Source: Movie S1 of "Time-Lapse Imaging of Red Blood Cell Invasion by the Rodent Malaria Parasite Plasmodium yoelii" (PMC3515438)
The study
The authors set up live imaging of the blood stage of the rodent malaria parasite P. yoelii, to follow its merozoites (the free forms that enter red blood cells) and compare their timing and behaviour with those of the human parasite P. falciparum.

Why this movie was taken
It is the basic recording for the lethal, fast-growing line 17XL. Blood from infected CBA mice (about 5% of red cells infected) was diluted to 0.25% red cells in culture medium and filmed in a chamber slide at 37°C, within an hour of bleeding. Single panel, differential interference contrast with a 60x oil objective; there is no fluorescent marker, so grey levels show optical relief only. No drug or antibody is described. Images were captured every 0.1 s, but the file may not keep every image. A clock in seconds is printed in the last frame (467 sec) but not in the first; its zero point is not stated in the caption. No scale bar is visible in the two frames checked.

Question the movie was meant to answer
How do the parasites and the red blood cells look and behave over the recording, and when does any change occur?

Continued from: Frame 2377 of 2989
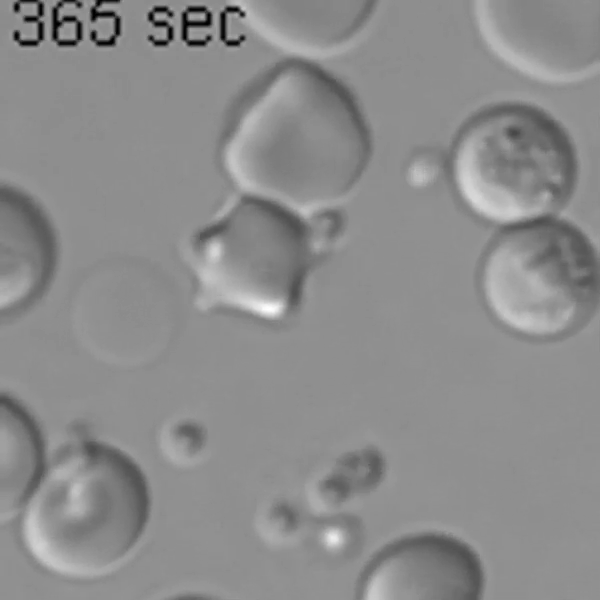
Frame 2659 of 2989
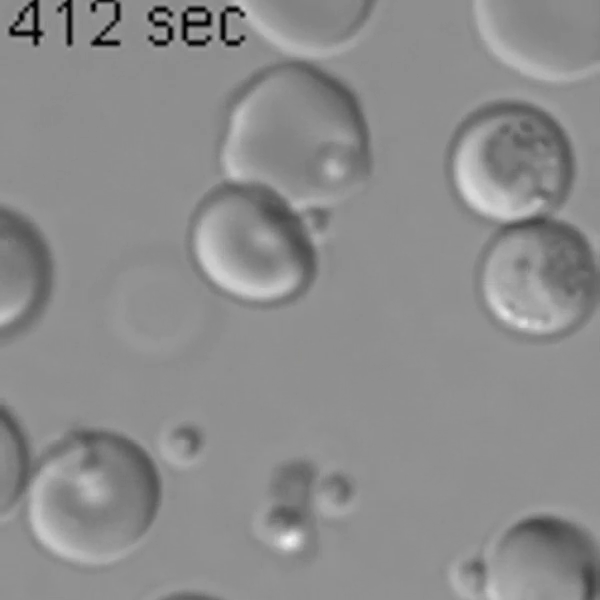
The central red cell reverses its crenation within about 6 s. Its star shape is still clear at 373 s; the spikes then soften, the outline is only angular at 376–378 s, and by 380–381 s the cell is a smooth oval, which it stays. Crenation was therefore reversible after about two minutes, faster than the 5–10 minutes reported for *P. falciparum* hosts (PMC4344246). Recovery still fits entry, although the bright central spot may be only the cell's dimple. Its outline is now about 35% smaller than before the attack, so it has not regained its original broad disc. The final rounding seems fast for rehydration alone; the cell may have flipped between two stable shapes.

That uppermost neighbour meets a merozoite from the older infected cell at 373–375 s, but its own membrane moves only from 378 s, after the central cell began to smooth. It puckers around the merozoite, is deeply folded by 381–383 s and stays creased until about 405 s, then is smooth by 412 s around a ring-like body near the rim. These 27 s of deformation match the central cell's. Strong motor pulling followed by elastic recovery fits the prelude to invasion, but entry remains unproven.

The lower-right host probably turns again, exposing a merozoite outside its rim at 412 s. The lower-left host keeps its pit beside the tethered body.

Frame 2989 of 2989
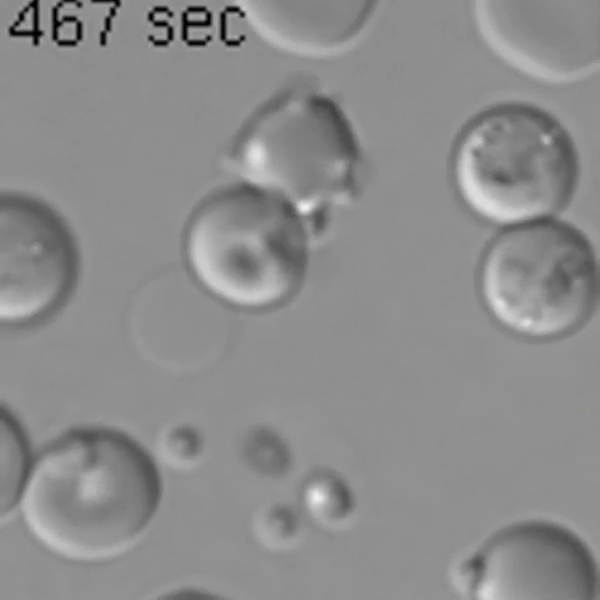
The uppermost neighbour is now probably the second red cell to be invaded, repeating the central cell's sequence. The ring-like body near its rim shrinks in place from about 416 s and is gone by 425 s, with none seen leaving. The cell turns angular by about 430 s, buds projections from 438–449 s and is a spiky echinocyte by 458–467 s. The change begins within about 15 s of the body's loss and becomes spiky about 30 s after it, close to the central cell's delay, probably through ion and water loss or membrane added during the attack. The repeat strengthens the invasion reading for both cells, though neither crossing was seen. A small body, probably another merozoite, remains outside where the two cells meet.

The central cell stays smooth with a deepening central dimple, so its recovery is lasting; no parasite is resolved inside.

The lower-right host still has a merozoite pressed at a notch in its rim. The lower-left host keeps its pit beside the platelet-like body, with no merozoite resolved on it, so both end unresolved, compact and without spikes. A few merozoites remain free nearly eight minutes after egress, and the older infected cells have not ruptured.

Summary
A *P. yoelii* schizont divides inside its red cell, packs haem waste as haemozoin and releases merozoites that must grip and enter new red cells. The schizont burst in about a second at the clock's zero, scattering about a dozen merozoites. Narrow forms were mostly spherical by 58–66 s. From 20 s, attached merozoites repeatedly deformed hosts, probably by motor force pulling on the membrane skeleton, which sprang back.

The central red cell creased from 179 s and was smooth by 206 s. Its merozoite shrank from view at 218–225 s, and the cell crenated from 252–257 s, then smoothed at 375–381 s. Its upper neighbour was deformed from 378 to 405 s, lost its associated body by 425 s and was spiky by 458–467 s. Both were probably invaded. The lower-left and lower-right hosts were folded for longer and became compact and rounded without spikes. The lower-right host kept a merozoite at its rim; the lower-left host's merozoite was lost from view by 231 s, and its lasting pit faces a platelet-like body present before egress. Several merozoites stayed free, and the older infected cells did not rupture.

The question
The movie answers this partly. It clearly times egress (0 s, before frame 379), merozoite rounding (by about 66 s, frame 691), strong central-cell deformation (179–206 s, frames 1273–1435), crenation (252–257 s, frame 1729), recovery (375–381 s, frame 2659) and the second cell's crenation (438–467 s, frame 2989). Merozoites wander, dock, leave and re-dock for minutes, while much early deformation is elastic and reversible. Entry is inferred: merozoites shrink in place within relaxed hosts (frames 1609 and 2989), but no crossing is resolved. In the companion recording of line 17X1.1, a merozoite likewise moves in from the rim, fades, and is followed by an angular and then spiky host. The lower-right host is a warning: at 150–183 s its merozoites crossed the rim in both directions, probably carried by a rolling cell.

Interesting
First, both probable invasions followed the same order at similar speed: about 27 s of deformation, relaxation, loss of the merozoite's profile about 20 s later, then crenation after nearly another half minute. In *P. falciparum*, deformation and internalisation each take about 10 s and crenation follows 31–38 s later (PMC4344246), so the early steps may be slower here. The times are fairly certain, the moment of entry is not, and there are two cells. Test: label merozoites and host membrane and film from the side.

Second, the central cell lost its spikes after about two minutes but ended with an outline about 35% smaller than at the start. It may have regained membrane balance without full volume, or lost membrane area; tilt could contribute. Recovery is clear, the cause is not. Test: three-dimensional volume and area imaging, with calcium dye and potassium-channel block.

Third, the lower-right host shrank in outline by about a quarter between 223 and 244 s, and the lower-left host also ended about a fifth smaller, both without crenating. They may have been invaded without crenation, or changed by repeated failed attempts that removed or tucked in membrane. In *P. falciparum*, merozoites blocked from entering by cytochalasin D or by AMA1–RON2 inhibitors can still make hosts crenate, so spikes report an earlier step, perhaps rhoptry release, more than entry itself (PMC4344246). Confidence is moderate, since only a few cells are seen. Test: image rhoptry release and host membrane together in crenating and rounding hosts.

